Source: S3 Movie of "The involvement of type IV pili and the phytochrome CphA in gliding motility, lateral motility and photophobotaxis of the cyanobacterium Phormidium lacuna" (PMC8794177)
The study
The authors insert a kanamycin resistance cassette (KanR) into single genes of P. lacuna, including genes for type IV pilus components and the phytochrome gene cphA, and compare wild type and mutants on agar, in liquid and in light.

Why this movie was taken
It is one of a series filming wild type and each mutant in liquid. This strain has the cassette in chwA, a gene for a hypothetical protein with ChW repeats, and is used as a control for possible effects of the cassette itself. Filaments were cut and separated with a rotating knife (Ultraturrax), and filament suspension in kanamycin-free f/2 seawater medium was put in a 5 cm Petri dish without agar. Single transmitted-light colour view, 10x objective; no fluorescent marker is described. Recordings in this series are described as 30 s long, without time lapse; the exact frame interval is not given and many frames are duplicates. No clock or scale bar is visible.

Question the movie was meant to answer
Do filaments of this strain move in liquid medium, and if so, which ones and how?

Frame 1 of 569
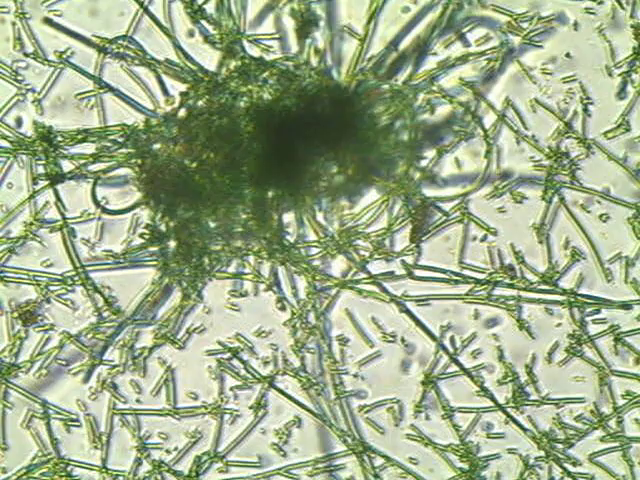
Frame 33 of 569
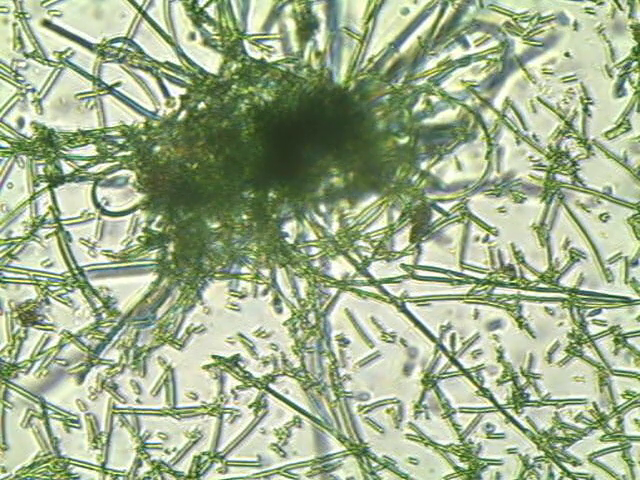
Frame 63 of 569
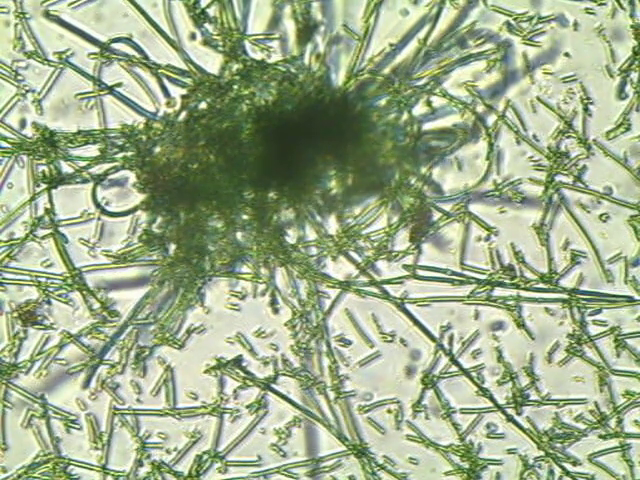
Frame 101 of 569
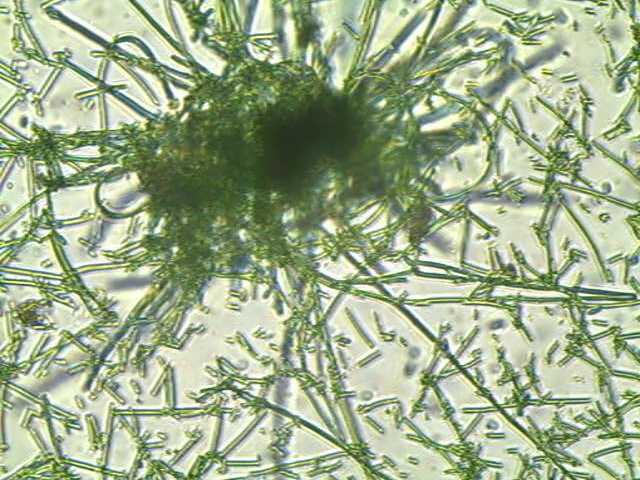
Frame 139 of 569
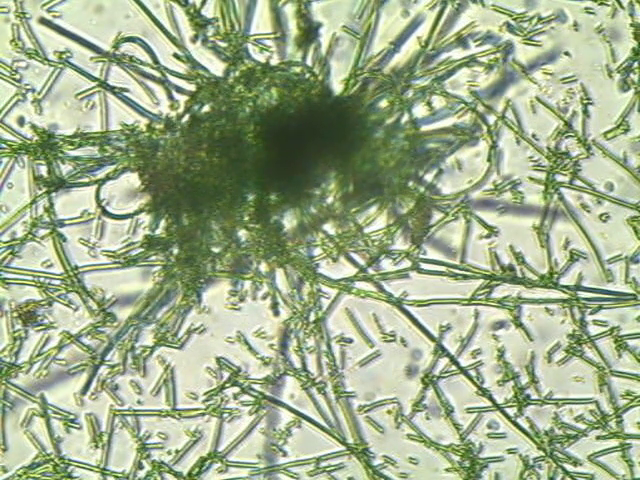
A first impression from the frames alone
A lone filament glides steadily along its axis on a plain dish floor without agar, and never reverses. The notes record both ends moving together by six to seven filament widths past resting pieces, at a nearly constant rate. Both ends advance, so this is not growth, tilt or bending, and the resting neighbours argue against flow and dish drift. The background leaves open whether filaments move in liquid at all. This filament is not held in the clump, yet it keeps one direction while clump filaments reverse. The dish floor, secreted slime or pieces lying beneath it may give its pili grip. The source of traction is inference.

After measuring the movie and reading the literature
A filament glides lengthwise on a dish floor
One cyanobacterial filament among resting fragments in a liquid-filled dish slides lengthwise by about a third of its length in a clip of about half a minute; later work from the same laboratory already reports this species moving on dish plastic at speeds that bracket the one estimated here.

What could not be tested comes first. Nothing here shows what the filament grips, whether it touches the plastic, or whether pili drive this filament. Its front tip has only eye readings, pilT tips were not measured, and no both-ends test was completed in another movie.

What is seen is real but small: 1 filament tracked at both ends in the chwA movie. It lies near-horizontal, about 125 px long, and moves right along its axis. Between frames 60 and 460 its rear goes from about 460 to 487 px and its front from about 587 to 613 px. An automatic rear-edge track gives 6.3 px per 100 frames, blocks ranging 5.4 to 7.5. Drift is at most 0.4 px and five of seven background patches stay within a pixel. This excludes growth and bulk flow. Results on the other side were a noisy 3.7 px backward step in the edge track, unequal slopes from a circular template tracker, and a propagated tracker that hardly moved. Stills show the last had slipped along the filament body.

"Lone" and "plain floor" are wrong. The filament crosses another, passes through a shifting tangle, seems to carry a short piece for part of the way, bows, and ends overlapping others. A second filament also slides, read by eye. Both were chosen because they moved. "Never reverses" carries little weight, since switching is rare within a minute on agar.

In wild type, one tip advances about 75 px, its rear hidden. In pilQ, 0 of 6 tips moved more than a pixel. pilT looked static in overlay. cphA and pilB were confounded by moving clumps or field. This fits pilus-dependent gliding, as the paper shows on agar, but for this filament it is inference.

Using the Fig 3F bar and a nominal 30 s, the speed is about 70 um/min. That exceeds the chwA agar histogram, which ends at 40-45; the wild-type tip would be near 150. Either liquid gliding is faster, or the inferred scale or time is off. A later study reports P. lacuna on dish plastic at about 50 um/min in red light and 130 in dark, and related species glide on immersed plastic or glass.

The source paper's liquid section, as far as read, treats only lateral movement, and Fig 3B does not point out floor gliders. What remains is an unremarked detail in this clip, useful as a caution when scoring two-colour overlays. The biology is known, so I score it low.

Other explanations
1) Traction mainly on crossing filaments, fragments or extracellular matrix, about 15%. For: tangle and a short piece shift with it, body bows; the paper moved filaments through invisible matrix with a needle; speed above the agar range. Against: the crossing diagonal and most neighbours stay put; the piece is left behind. Not separable from floor traction here. 2) Passive pulling by another moving filament through matrix, about 4%. For: clump filaments move nearby. Against: steady axial advance of both ends. 3) Flow, stage drift or focus, under 1%: drift at most 0.4 px, resting patches. 4) Growth, tilt or bending alone, under 1%: both ends advance by 26-27 px, although a small bend is present.

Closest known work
Nearest: PMC13383048 (opened in part): P. lacuna filaments on Petri dish plastic, about 50 um/min in red light and 130 um/min in dark, with direction changes; same species and dish format, different strain, light and recording. What is left as new: only that it is visible, unremarked, in a chwA clip of the 2022 liquid assay. PMC8794177 (source, opened): agar gliding and pil dependence. PMC4561352 (opened in part): Oscillatoria-like filaments settled in a water-filled plastic Petri dish, about 50-215 um/min with temperature. PMC12286601 (opened in part): Fluctiforma gliding on glass and under agar, about 0.5-1 um/s, with reversals. PMC11178357 (opened in part): Kamptonema and Oscillatoria lutea gliding on liquid-immersed surfaces. PMC7292380 (opened in part): P. lacuna moves along its long axis on agar.

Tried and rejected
Template tracking with hand-read anchors: stepwise and circular, unequal slopes, not used as evidence. Propagated template tracker: near-zero motion on both tips, rejected as locked on background or filament body. Wall-contrast kymograph of the front tip: too cluttered to fit. Frame-difference threshold: no exact duplicates found, but compression noise means stated duplication was not tested. Kymograph of the second glider missed its curved path, so that case rests on stills. Whole-frame registration in cphA and pilB is dominated by moving clump or field.

